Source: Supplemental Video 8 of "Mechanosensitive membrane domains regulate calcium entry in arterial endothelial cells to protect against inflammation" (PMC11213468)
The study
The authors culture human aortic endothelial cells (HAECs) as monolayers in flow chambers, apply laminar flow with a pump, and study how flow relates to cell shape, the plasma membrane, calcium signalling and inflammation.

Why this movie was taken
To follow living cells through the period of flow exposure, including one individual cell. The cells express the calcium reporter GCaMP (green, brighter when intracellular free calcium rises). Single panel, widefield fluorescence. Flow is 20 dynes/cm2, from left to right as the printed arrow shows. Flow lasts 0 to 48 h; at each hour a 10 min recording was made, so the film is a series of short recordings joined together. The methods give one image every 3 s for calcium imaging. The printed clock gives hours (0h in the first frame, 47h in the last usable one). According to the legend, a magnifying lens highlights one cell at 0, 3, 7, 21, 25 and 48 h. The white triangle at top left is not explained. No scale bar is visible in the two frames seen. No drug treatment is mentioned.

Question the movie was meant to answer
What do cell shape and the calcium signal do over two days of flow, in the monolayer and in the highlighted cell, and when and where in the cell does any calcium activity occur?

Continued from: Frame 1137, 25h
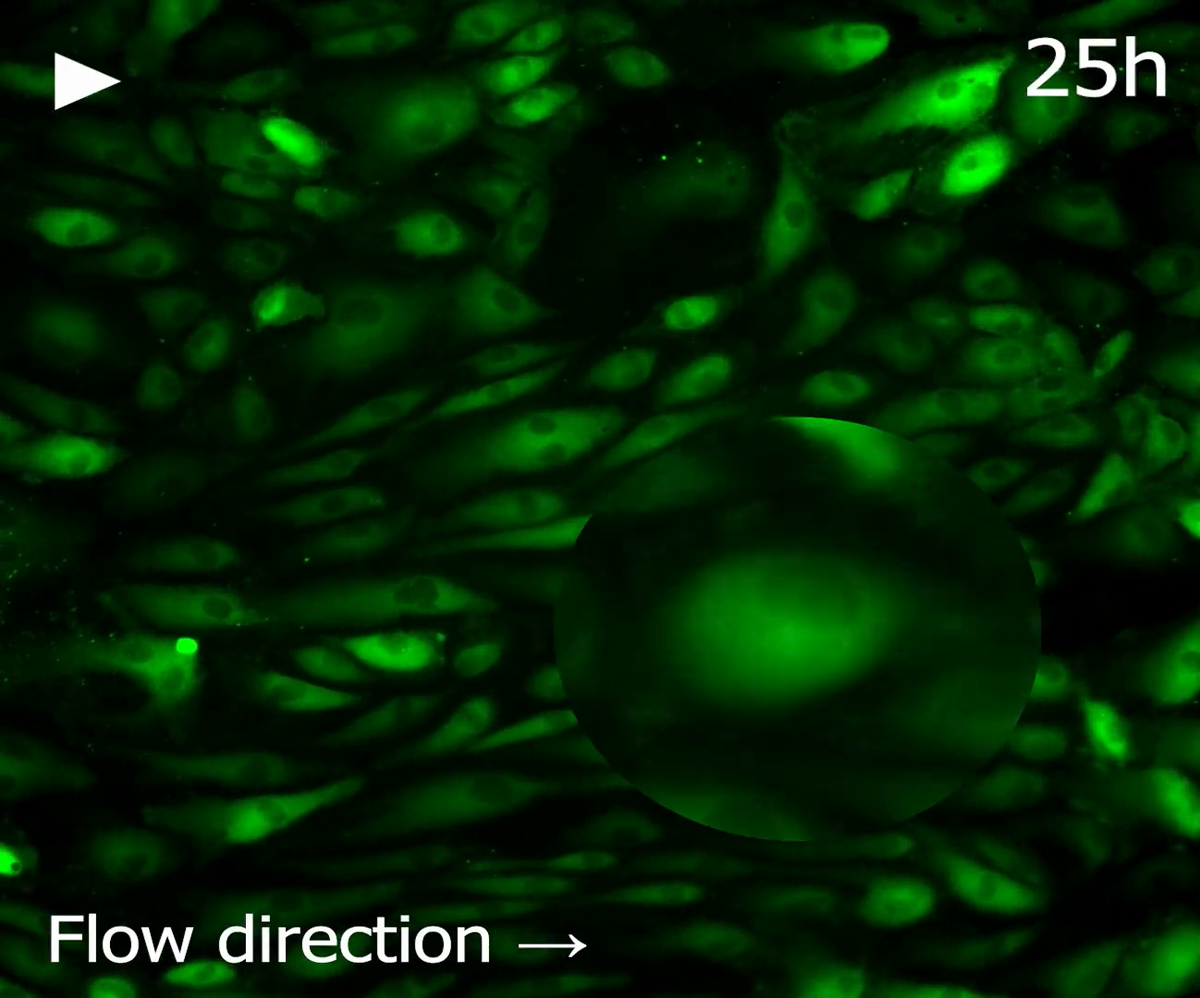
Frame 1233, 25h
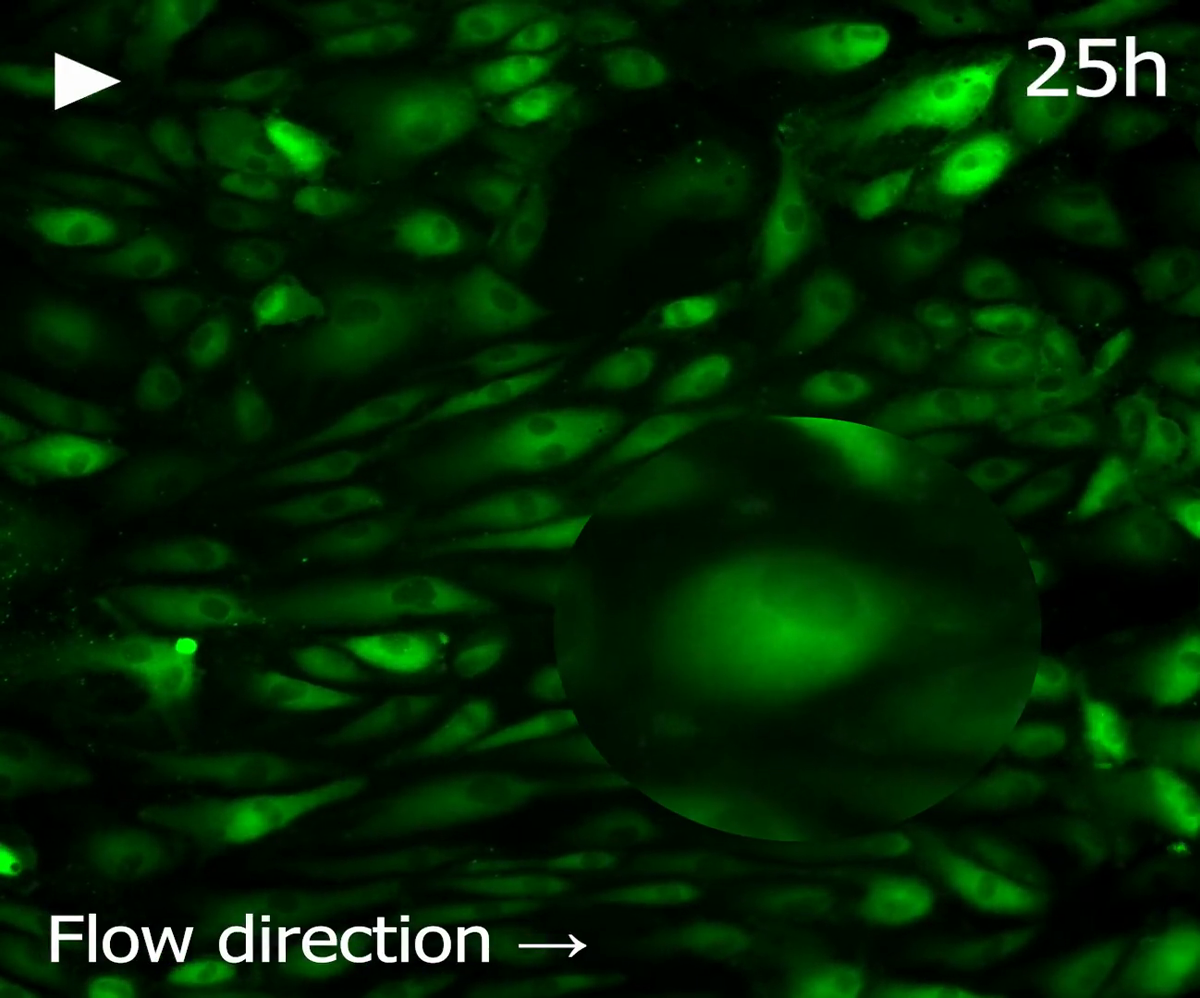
At 25 h the highlighted cell is calcium-quiet and keeps its compact oval shape throughout this recording, so the retraction over the preceding hours is not continuing at a visible pace and no new tail forms. Its GCaMP still grades smoothly from the body, and neither end flashes as the upstream half did at 3 h. The nuclear outline sharpens without the cytoplasm surging, which suggests slight flattening or a focus change. The nucleus sits downstream and to one flank of the brightest cytoplasm, so some front-rear asymmetry may survive the loss of elongation.

Low in the monolayer, an aligned spindle brightens only along its downstream end for a single sample and recovers by the next. With no lasting change in shape, this is probably another end-confined calcium rise, in a cell that has kept its elongation.

The ragged, oblique cell near the downstream edge gains a small, very bright body at its lower tip late in the recording, which then disappears from the tip. A speckled fragment is visible farther downstream afterward. The cell may be blebbing or shedding a piece that flow carried away, but I cannot link the two securely, and a local calcium rise at the tip remains possible. Elsewhere, a few upper cells adjust their margins; alignment is essentially unchanged over these minutes.

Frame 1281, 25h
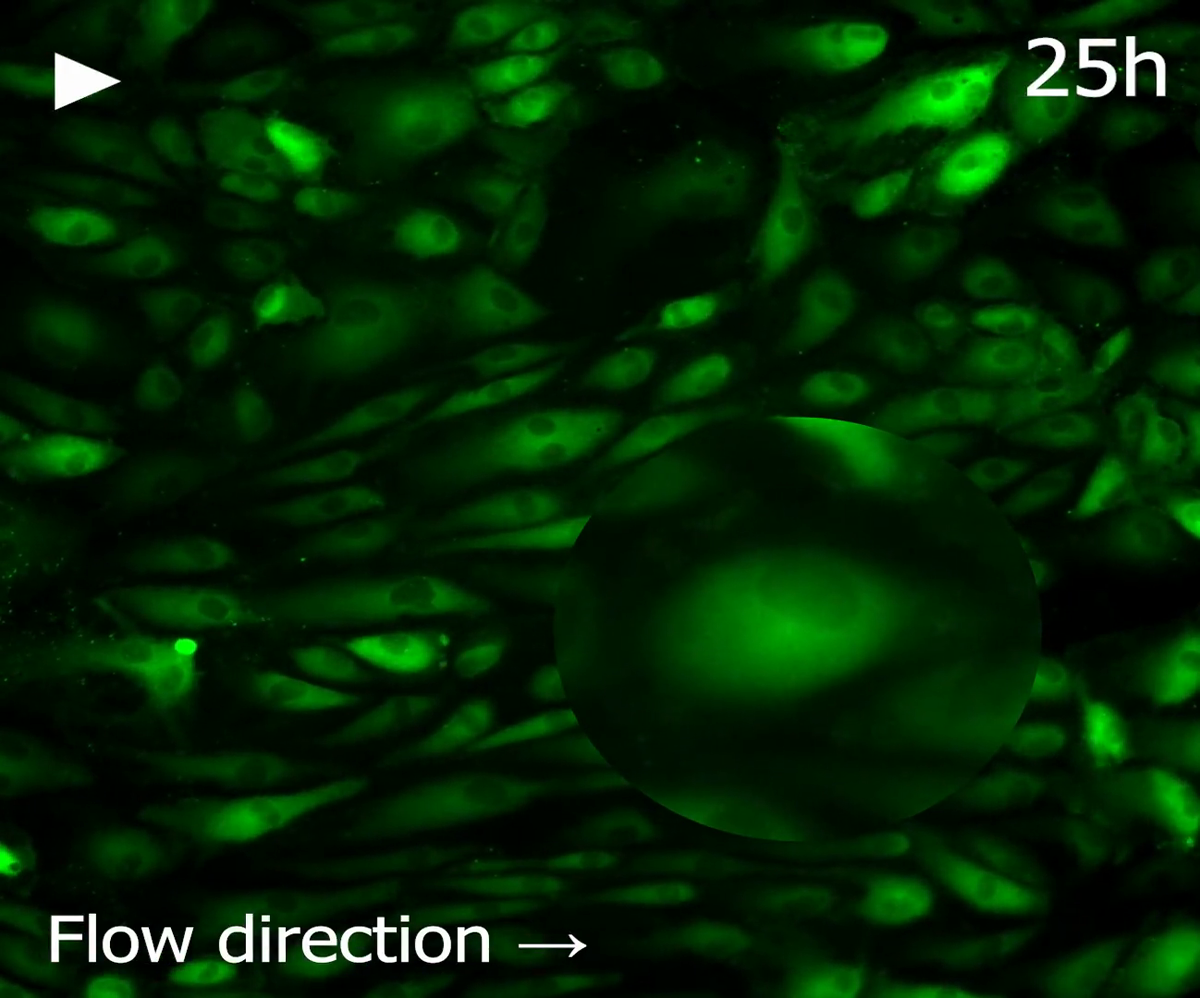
A neighbour on the highlighted cell's downstream flank fires a large calcium transient, about four times its resting level, that fills the part of the cell in view and is gone by the next sample, within about 12 s. The highlighted cell, visible beside it, does not change at all. The signal therefore did not pass between these two cells, unlike the paired surge at 3 h, so contact alone is not enough for coupling. Detachment or thickening would not reverse so quickly.

The highlighted cell holds its compact oval for the rest of this recording, with neither end flashing. Its nucleus remains downstream and to one flank of the brightest cytoplasm, so that asymmetry is stable over minutes. The shape after tail retraction is a settled state on this timescale.

The surrounding monolayer is otherwise almost unchanged, with no wave and no visible gain in alignment. Small edge activity continues: a tiny body beside one bright mid-field cell becomes two specks, perhaps by blebbing or fragmentation. At the downstream edge, the speckled fragment now appears to join the ragged lower margin of a neighbouring cell, so it may be part of that cell; this weakens my suggestion that the oblique cell shed it.

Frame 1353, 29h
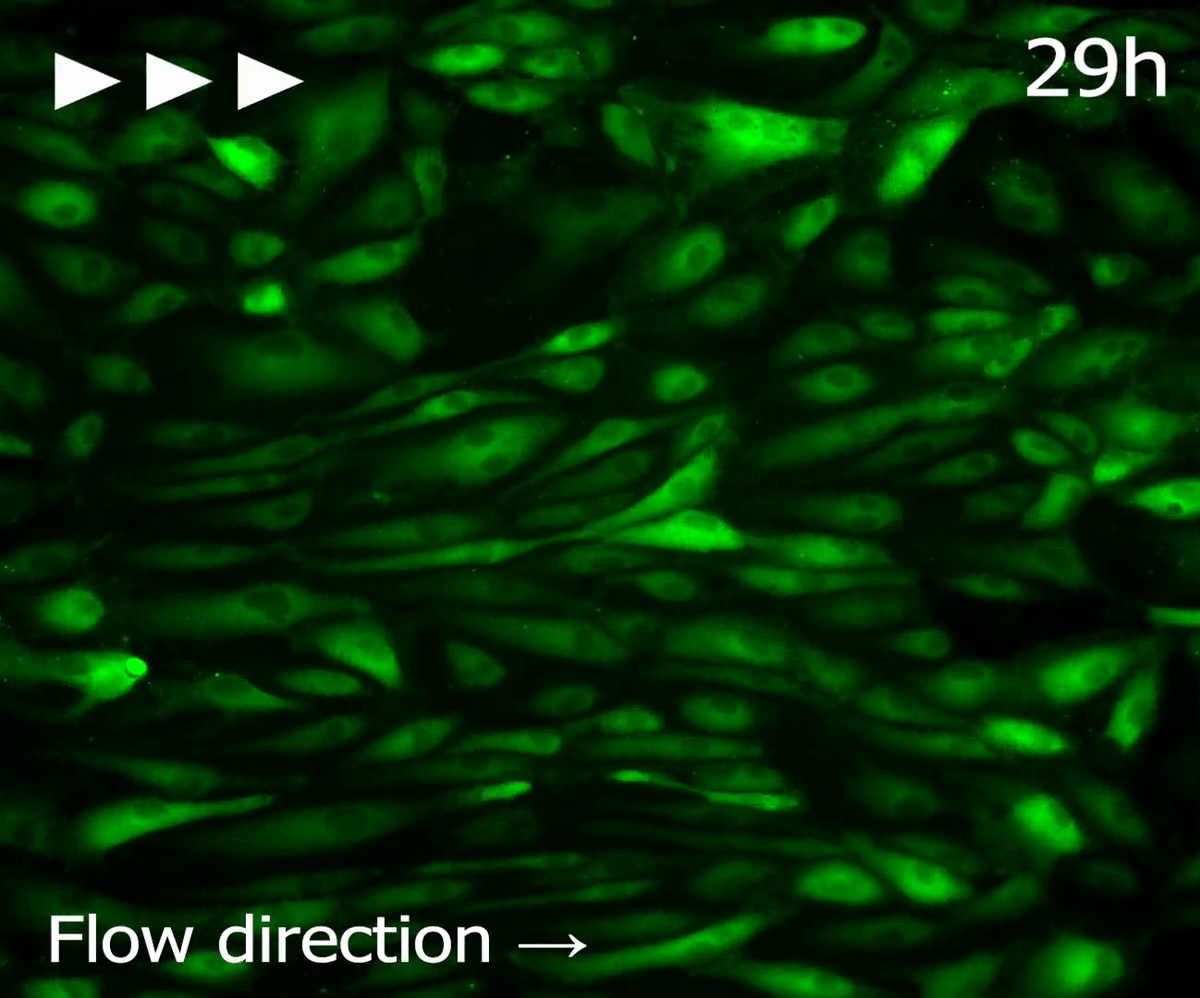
By 29 h calcium activity is appearing at the downstream ends of aligned cells, while migration against flow remodels the monolayer. At 28 h a broad, apparently binucleate spindle lights up only in its downstream tail, and a slender spindle in the lower middle fires at its downstream end at 28 h and again, more strongly, at 29 h. Each rise lasts one or two samples and leaves the nuclear region unchanged, so local calcium explains it better than a thick rear, which would not dim so fast. In these cells the trailing rear is the active end, but which channel opens there is not shown.

The large bright cell near the top and several neighbours shift upstream past an oval cell that stays put, so they move by active migration, which image drift alone cannot explain. One neighbour loses its long cross-flow process, rounding by 26 h and becoming oval by 29 h, probably as an adhesion releases and actomyosin contracts. The two bright mid-field spindles shorten their downstream ends into thick wedges while thin processes reach upstream, as expected for rear retraction behind a leading extension.

The ragged cell near the downstream edge compacts by 27 h, then re-spreads along the flow, so it is more likely viable and contracting than dying. I cannot securely follow the highlighted cell.

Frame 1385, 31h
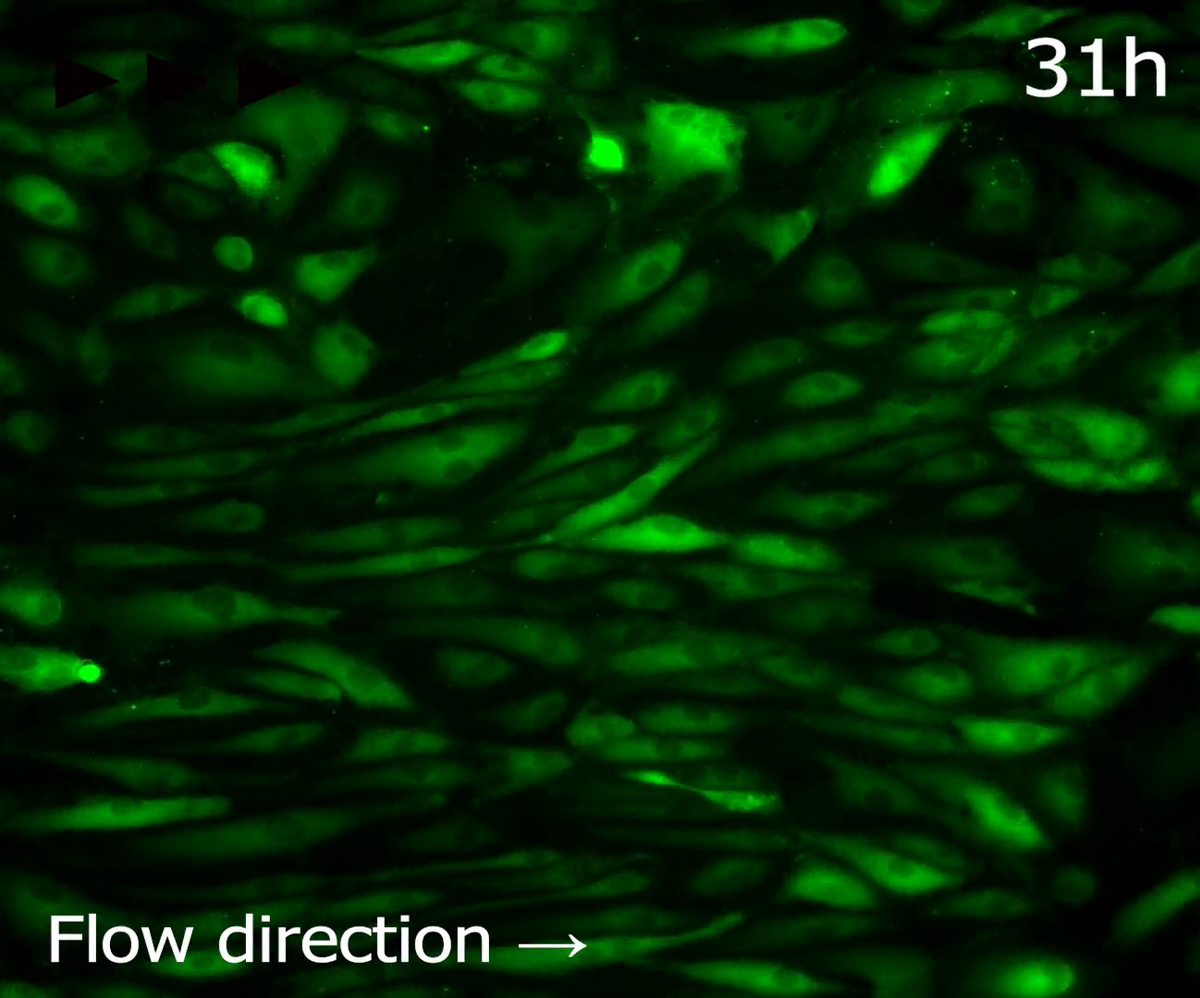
The cells keep migrating against flow mainly by pulling in their rears, and the rear is also where calcium rises: at 30 h a cell near the upstream edge lights up along its thin downstream tail for one sample, then dims, while its body hardly changes. The large bright cell near the top tilts its tapered downstream end by 30 h and has drawn it in by 31 h, leaving a compact body with a ragged downstream margin. Near the upstream edge, another cell carries a bright bead on its rear as it advances. That bead persists for hours, favouring a condensed retraction bulb over a calcium transient, so lasting and brief brightness at a rear need separate readings. A dark gap opens near the lower downstream edge, probably as cells move upstream out of it.

The oval cell just upstream of the large one saturates and rounds by 30 h, and at 31 h is compact, angular and undivided. Strong contraction, mitosis or early death with calcium overload all remain possible.

The oblique mid-field wedge slims again, so the thick rears I described at 29 h were temporary. A star-like cluster downstream closes into a smooth, nested group. No calcium wave appears.

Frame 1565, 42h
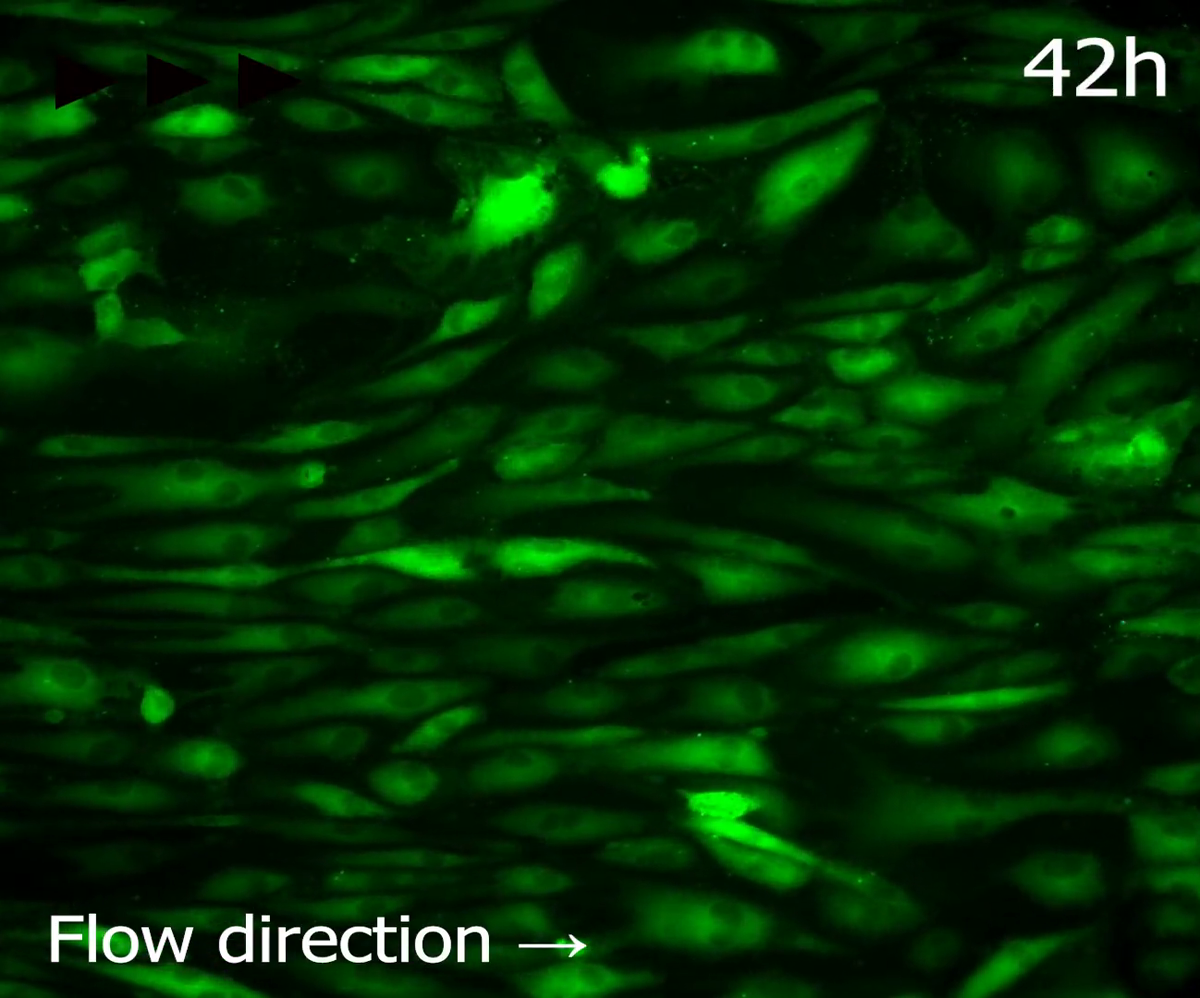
Between 31 and 42 h the aligned monolayer fires repeatedly at its downstream cell ends while it keeps its flow axis and replaces individual cells. At 31 h a spindle bordering a dark gap lights up only in its downstream end, to about four times baseline, and is quiet in the next sample. A cell that looks like the broad, apparently binucleate spindle of 28 h brightens in its trailing tail at 32 and again at 36 h, and another binucleate spindle does so at its downstream end at 40 and 42 h. The same ends fire more than once, which suggests a lasting specialized domain at the rear. A process beside the bright mid-field wedge also fires at 32 and 35 h, but I cannot tell which end it belongs to.

The angular, saturated cell at 31 h is gone by 33 h with no visible daughters, favouring death or detachment over mitosis. The large bright cell then sends a ragged, branched fringe upstream into that space, and its body follows and compacts by 41 h: protrusion, adhesion, then rear contraction.

Upper spindles lengthen, though several cells there stay oval. The dark gap downstream is largely reoccupied. A saturated sphere appears only at 41 h, probably mitotic or detaching. By 42 h a dim, spread cell beside the large one appears to have become a bright, hooked body; contraction and calcium rise cannot be separated. No wave appears.

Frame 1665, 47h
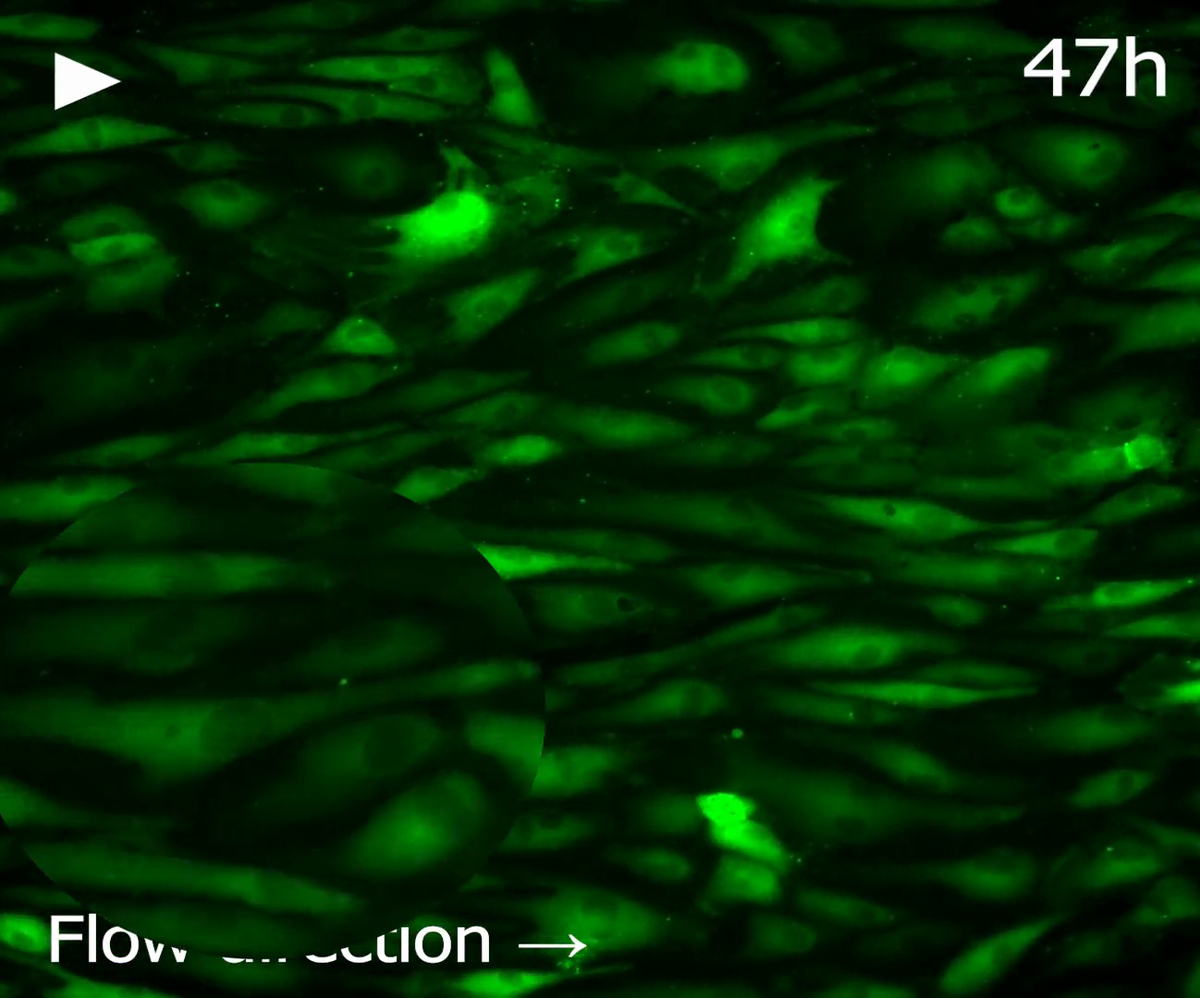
The monolayer suddenly loses a spread cell at 44 h, and two cells lining the new gap respond with calcium. Between neighbouring samples in that recording a dim, triangular cell downstream of the large oblique upper cell vanishes, leaving a dark space. In the same sample a thin spindle along the lower rim flares to saturation and the oblique cell brightens. The spindle was already there and is nearly back to its earlier brightness, still in place, at 45 h, so its flare is a calcium transient rather than contraction or detachment. Abrupt retraction or detachment of the lost cell probably stretched its neighbours or released ATP onto them, as at a small wound. By 46 h the gap is mostly covered, probably by re-spreading.

Elsewhere, activity stays at cell ends: at 43 h a spindle in the middle, and at 47 h a slender lower one, brighten only at the downstream end and recover.

The hooked body of 42 h is replaced by a dim, spread cell by 43 h and perhaps two by 44 h, so it was contracting reversibly or dividing. The large bright cell sends a forked process across the flow and a fringe upstream. One mid-field cell moves far upstream while a neighbour barely moves, confirming active migration.

At 47 h the lens shows what is probably the highlighted cell, a long, dim, flow-aligned spindle tapering downstream.

